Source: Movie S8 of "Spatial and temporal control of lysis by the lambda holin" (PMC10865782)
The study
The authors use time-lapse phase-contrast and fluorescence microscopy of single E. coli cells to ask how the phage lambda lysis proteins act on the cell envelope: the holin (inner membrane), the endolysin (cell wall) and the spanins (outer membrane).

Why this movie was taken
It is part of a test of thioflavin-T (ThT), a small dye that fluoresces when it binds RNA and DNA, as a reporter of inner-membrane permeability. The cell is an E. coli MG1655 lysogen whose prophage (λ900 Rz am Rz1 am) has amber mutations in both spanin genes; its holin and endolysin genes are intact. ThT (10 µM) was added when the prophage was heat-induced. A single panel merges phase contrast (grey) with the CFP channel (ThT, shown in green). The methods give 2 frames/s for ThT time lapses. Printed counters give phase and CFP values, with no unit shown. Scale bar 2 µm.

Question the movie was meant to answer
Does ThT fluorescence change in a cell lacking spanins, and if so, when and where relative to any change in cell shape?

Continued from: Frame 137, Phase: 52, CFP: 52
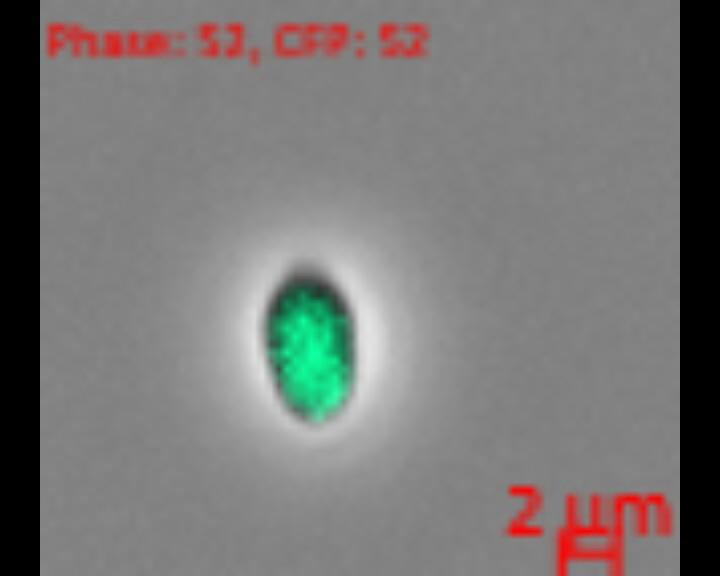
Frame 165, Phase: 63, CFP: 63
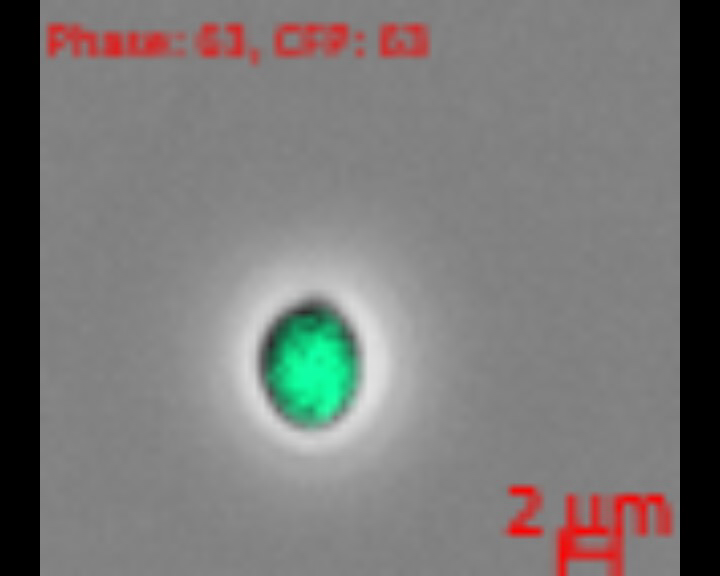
The cell keeps relaxing from a short ellipsoid toward a sphere, as expected if endolysin has removed most of the wall's shape-holding restraint and the remaining envelope simply rounds up. Over 11 counts it shortens steadily from about 5.3 to 4.4 µm and widens from about 2.9 to 3.2 µm. The free end does most of the moving, while the tethered pole barely shifts. Estimated as an ellipsoid, its volume stays roughly constant, so this looks like reshaping, not swelling or loss of contents.

ThT brightens further across the centre and tethered half, fitting continued dye binding to RNA and DNA, with thickening adding signal. The gain looks small late on, but display saturation could hide a further rise. The free-pole rim stays dark and weakly labelled, and its tip shrinks to a small nub, probably the last of the former cap. The contents remain phase-dark and bounded, so an outer barrier, presumably the outer membrane, still holds without spanins.

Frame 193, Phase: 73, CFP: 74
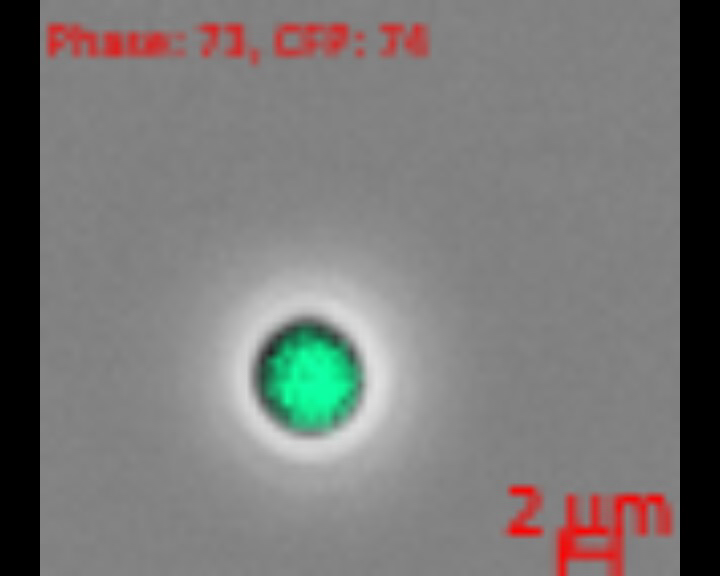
The cell has almost completed its change from rod to sphere, which is the shape expected of a closed envelope no longer held by an intact wall. It shortens from about 4.4 to 3.9 µm and widens from about 3.2 to 3.6 µm, slowing as it nears a sphere. The free-pole nub flattens away by about count 70, so no remnant of the former cap stands out. Estimated volume changes little here. Compared with the starting rod, though, the near-sphere encloses roughly twice the volume within about the same surface area, so water uptake probably helped inflate it, with existing membrane able to supply essentially all of the surface.

ThT remains bright over RNA and DNA in the cell interior with no clear further rise, though display saturation may hide one. The weaker rim fits thinner cell edges and does not prove a dye-free periplasm. The contents stay phase-dark and bounded, supporting an outer membrane that still holds without spanins.

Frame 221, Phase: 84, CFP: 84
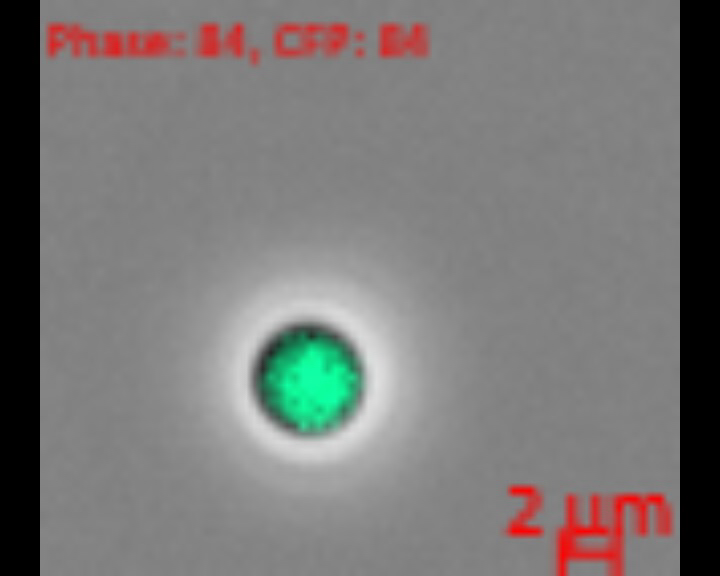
The cell has reached its end shape, a nearly perfect sphere about 3.6 to 3.7 µm across. A small remaining shortening along the old long axis, mostly in the first few counts, brings it there, and it then holds steady. A closed envelope with little effective wall restraint would settle into this shape, and the absence of further swelling suggests that water movement and envelope tension are now roughly balanced.

The sphere stays phase-dark and does not burst or fade, so most dense contents remain inside. This fits an outer membrane that still holds as the last barrier without spanins, although the movie cannot show that membrane directly.

ThT stays bright over the interior with only frame-to-frame flicker, so dye binding to RNA and DNA may be near a plateau, though saturation could hide change. The persistently weaker rim toward the former free pole and one flank could be uneven contents or channel misalignment. Overall, detectable ThT entry preceded clear rounding and continued through it.

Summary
In lambda lysis, holin opens the inner membrane, endolysin escapes and cuts the wall, and spanins remove the outer membrane. This lysogen lacks the last step. Counter units are not given.

From counts 0 to about 19 the cell stays a stiff, phase-dark rod about 11 µm long, rocking on one pole, with no sustained ThT signal. Faint ThT specks persist from 21–23 and become a clear signal by 29, so the inner membrane has become permeable, probably through holin.

The rod starts to shorten at about 26–27, losing some 7% by 29, and straightens. Between 30 and 34 it yields: it shortens sharply and its free end swells, probably because endolysin is cutting the wall. A pale cap emerges at that pole by about 33 and closes by 52. The cell rounds through 63 and 73 into a sphere about 3.6 µm across, stable by 84. ThT brightens, then seems to level off. No burst is seen, as expected if the outer membrane holds.

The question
Yes: ThT fluorescence rises in this spanin-less cell. Persistent specks appear at 21–23, when the rod is still full length; shortening becomes measurable at about 26–27, and ThT covers most of the cell by 29. Clear swelling follows at 30–34. Detectable ThT therefore precedes shortening by several counts and rounding by more, then increases through it. The signal lies over the cytoplasm, is absent from the pale cap, and marks no single entry site.

The movie answers this clearly for one cell. It is only partial on exact onset, which is near the display threshold, and on cause; cell thickening and display saturation affect later brightness. Companion movies help, also with one cell each. A lambda-infected cell that does burst (Movie S7) likewise shows ThT first, then about 12% shortening, then collapse. A cell with spanins and secreted endolysin replacing the normal lysis cassette, so presumably without holin (Movie S9), shows none until it breaks open. Both fit holin as the cause of the early rise.

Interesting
1. *Inflation accompanies the collapse of the rod.* Estimated volume roughly doubles from rod to sphere, with a large part gained by about 41 and slower growth afterwards; surface area ends within roughly 10% of the rod's. Water uptake may inflate the cell until envelope area limits it. Moderately sure of the direction, less of the size, since phase edges and the ThT overlay blur the outline. Test with membrane dyes and varied external osmolarity.

2. *A transient cap at the free pole (about 33–52).* Cytoplasm withdraws, leaving a ThT-free space that later closes. It may be expanded periplasm under outer membrane. The event is clear, its identity a guess; a blocked-lysis cell in Movie S1 also shows a pale patch at one pole while rounding. Test with periplasmic and inner- and outer-membrane fluorescent markers.

3. *The two ends yield unequally.* The free end swells while the tethered half is still narrow, after only a slight flare at the tethered pole. The Movie S1 cell also swells at one end, but there the pale patch is at the opposite pole, so cap and swelling need not share a site. Wall cutting may start unevenly, perhaps near a holin lesion, or attachment may restrain one pole. Low confidence. Test with labelled holin and peptidoglycan across many free and attached cells.

